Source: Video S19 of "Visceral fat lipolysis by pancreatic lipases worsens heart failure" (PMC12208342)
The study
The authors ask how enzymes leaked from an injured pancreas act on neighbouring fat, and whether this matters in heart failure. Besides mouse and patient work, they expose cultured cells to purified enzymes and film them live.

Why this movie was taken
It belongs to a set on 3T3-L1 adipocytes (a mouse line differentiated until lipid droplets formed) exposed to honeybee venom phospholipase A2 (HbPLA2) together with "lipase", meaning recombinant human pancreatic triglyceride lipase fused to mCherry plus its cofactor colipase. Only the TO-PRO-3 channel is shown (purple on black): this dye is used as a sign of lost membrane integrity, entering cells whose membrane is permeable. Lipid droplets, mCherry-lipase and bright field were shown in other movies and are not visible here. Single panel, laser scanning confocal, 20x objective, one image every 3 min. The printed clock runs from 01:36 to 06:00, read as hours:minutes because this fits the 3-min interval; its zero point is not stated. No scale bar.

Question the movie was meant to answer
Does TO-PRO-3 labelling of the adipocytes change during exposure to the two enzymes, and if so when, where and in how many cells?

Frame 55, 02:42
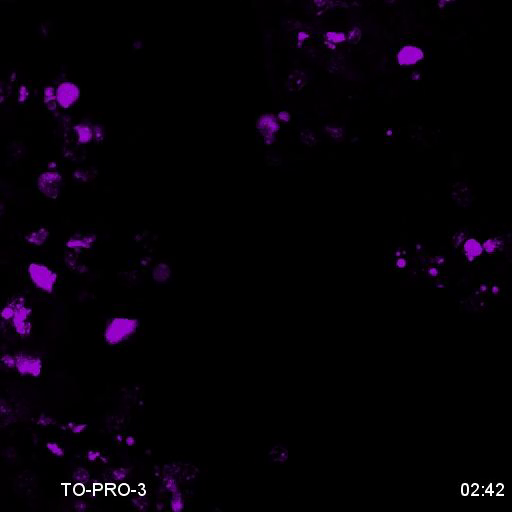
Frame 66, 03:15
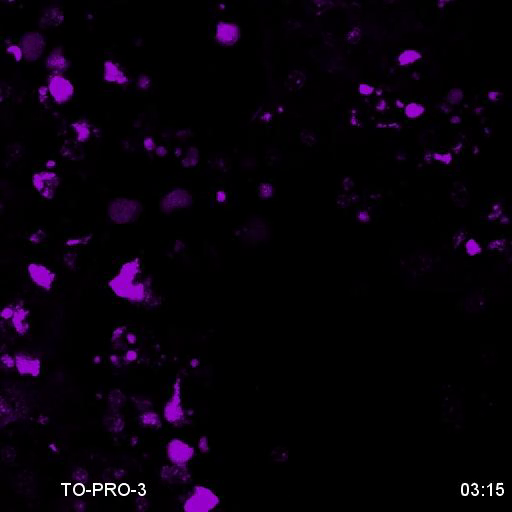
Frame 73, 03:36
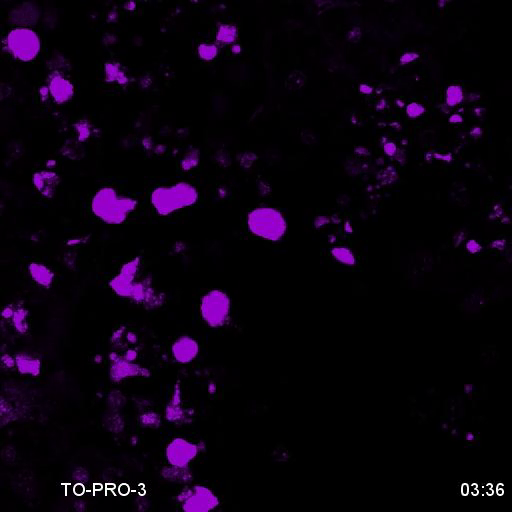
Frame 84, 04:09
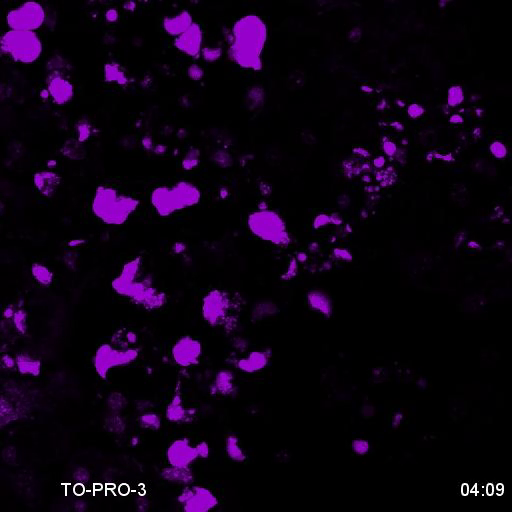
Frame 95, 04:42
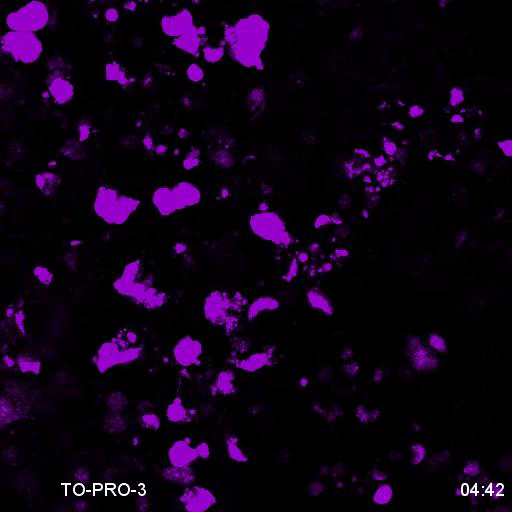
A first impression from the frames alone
Attacked fat takes on angular, notched and crescent shapes and keeps them for hours, as if it had stopped being a simple liquid. Seen: several bodies first appear as dim, smooth, round discs and turn bright and non-round within about 3-12 min (02:36 to 02:42; 03:15 to 03:36; 04:57 to 05:06). The V-shaped body stays angular from 02:57 to 06:00, and the crescent below centre persists from 04:12 to 06:00. Established: a free liquid triglyceride droplet should quickly round up under surface tension, and fat digestion can yield fatty acid, monoglyceride and calcium-soap phases that are viscous or solid. Inference: lipolysis may turn the droplet into a soap-like or liquid-crystalline phase, and the TO-PRO-3 rise may mark that change because the cationic dye binds ionised fatty acids. This would be a live view of an early saponification step relevant to fat necrosis. The notes explain the shapes as deformation, which does not explain why they persist.

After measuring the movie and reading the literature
Enzyme-digested fat drops lose their round shape
In one filmed field, seven of seven tracked fat drops that had been round became notched, crescent-shaped or ragged after pancreatic lipase arrived, did not become round again in the 1-2.5 hours left, and filled with a dye meant to mark dead cells.

What the material is was not tested: no movie probes fluidity, birefringence, chemistry or calcium. What follows separates seen from inferred.

Fat cells store triglyceride as oil, and oil drops are round because surface tension makes them so. The first reader, seeing only TO-PRO-3, proposed that the irregular purple bodies were fat that had lost this property. Companion channels of the same field allow a partial test.

Seen: the large bodies are mostly fat. LipidTOX shows droplets of dying cells merging into large smooth spheres, which brighten and then become notched, waisted, crescent-shaped or ragged. Bright field shows clear spheres becoming mottled and dented. TO-PRO-3 fills them: correlation with lipid climbs from 0.04 to 0.92, and 36 of 42 large dye bodies overlap lipid. Bleed-through is excluded.

Of nine hand-picked bodies, seven had a clean round phase (circularity 1.00-1.02). All seven were below 0.90 through frames 100-121. Lipase signal reached all seven before the dye. A free oil drop should round in far less than one frame (established physics).

Against a simple solid: three bodies partly re-rounded late (right 0.58 to 0.83, V 0.37 to 0.54, d4 0.36 to 0.50), d5 is only slightly dented, and some dye-filled bodies stay near round. Dye led shape loss by 1-17 frames in five of seven and followed by one frame in two, so dye uptake and stiffening are not one step.

The event repeats in the one independent lipase-containing movie opened, in two bodies followed by eye; one took up dye while round and then notched. With phospholipase alone, dye marks mostly round nucleus-sized spots. Published stills show round drops with phospholipase alone, inactive lipase, or orlistat. Active lipolysis is thus the likely cause.

Inferred: a viscous, liquid-crystalline or soap-like product phase, as known for digested oil. A skin over liquid, or moulding by debris, is not excluded. Dye binding to ionised fatty acid is untested; released DNA is a rival.

Figure 7D1 displays the matching shapes, but the text describes droplet loss and dye uptake by cells. The shape change is a new setting for a known digestive process (nearest opened: PMC4884793). What seems new is the dye in altered fat: in this field many large dye-positive objects are fat, so counting them as dead cells could overstate injury; that effect on the published counts was not measured. Polarised light, photobleaching, a nuclear counterstain and calcium chelation would settle it.

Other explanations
1) Liquid fat moulded by cell remnants (0.15). For: bodies sit in granular debris; three bodies partly re-round late. Against: undigested drops beside the debris are spherical; texture inside the bodies changes in bright field; the shapes last 1-2.5 h. No drop freed from debris was available, so not excluded.
2) Interfacial skin or adsorbed protein around a still-liquid core (0.3). For: crescent still refractile inside while notched (frames 83-85); mCherry rim round the waisted body (frames 66-67). Against: dye fills the whole section; later bodies look granular throughout. Not excluded.
3) Large bodies are nuclei or whole dead cells (under 0.05). Against: overlap with LipidTOX in 36 of 42. About a third of all 83 dye objects lack lipid overlap and may be nuclei or debris; there is no nuclear counterstain.
4) Bleed-through (under 0.03). LipidTOX >=200 pixels have median TO-PRO-3 of 0 at frames 20, 40, 50; the dye-positive fraction there is 0, 1.1 and 5.1%, rising as bodies convert. Only 0.6-0.8% of mCherry-saturated lipid-free pixels are dye-positive.
5) Released DNA adsorbed on fat gives the dye signal (0.25). For: dsDNA in medium is raised (Fig 7G). Against: whole-section filling. Untested.
6) Focus change (under 0.05). Bodies move in z, but three channels agree on shape.

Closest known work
Nearest opened: PMC4884793. Lipase digestion of lipid formulations by light microscopy: drops crenate, then viscous isotropic and liquid-crystalline phases form within minutes. Differs: bile-salt drug formulations, no cells, no viability dye. It cites Patton & Carey 1979 'Watching fat digestion' (not opened) for lamellar, viscous isotropic and calcium-containing crystalline phases.
PMC6906996 (passages opened): liquid-crystalline interior of digested oil emulsions by SAXS; no shape movie, no cells.
PMC7137450 (passages opened): liquid-crystalline lipid droplets in fatty liver by polarised light; chronic diet, no lipase, no live transition.
PMC7019478 (search hit only, not opened): extracellular calcium and linoleic acid in pancreatitis.
PMC12208342: the source.
Left as new: the shape change in dying adipocyte cultures, and TO-PRO-3 filling the altered fat. One search for viability dyes in lipid found nothing relevant, which is weak evidence of absence.

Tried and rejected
Fixed-window intensity traces missed the bodies (wrong coordinates) and were replaced by mask tracking. The V body's round phase and the 'late' body's early track were unreliable and left out of the order of events. 'Shape loss triggers dye uptake', or the reverse, was rejected: the order varies in 7 bodies. Bleed-through, duplicate frames, drift, and nuclei as the large bodies were tested and rejected. Whole-field dye-mask overlap (IoU 0.65 frames 95-121, 0.78 frames 106-121) mixes shape stability with new bodies, so per-body overlap was used. The orlistat movie was not opened; only its still was seen.

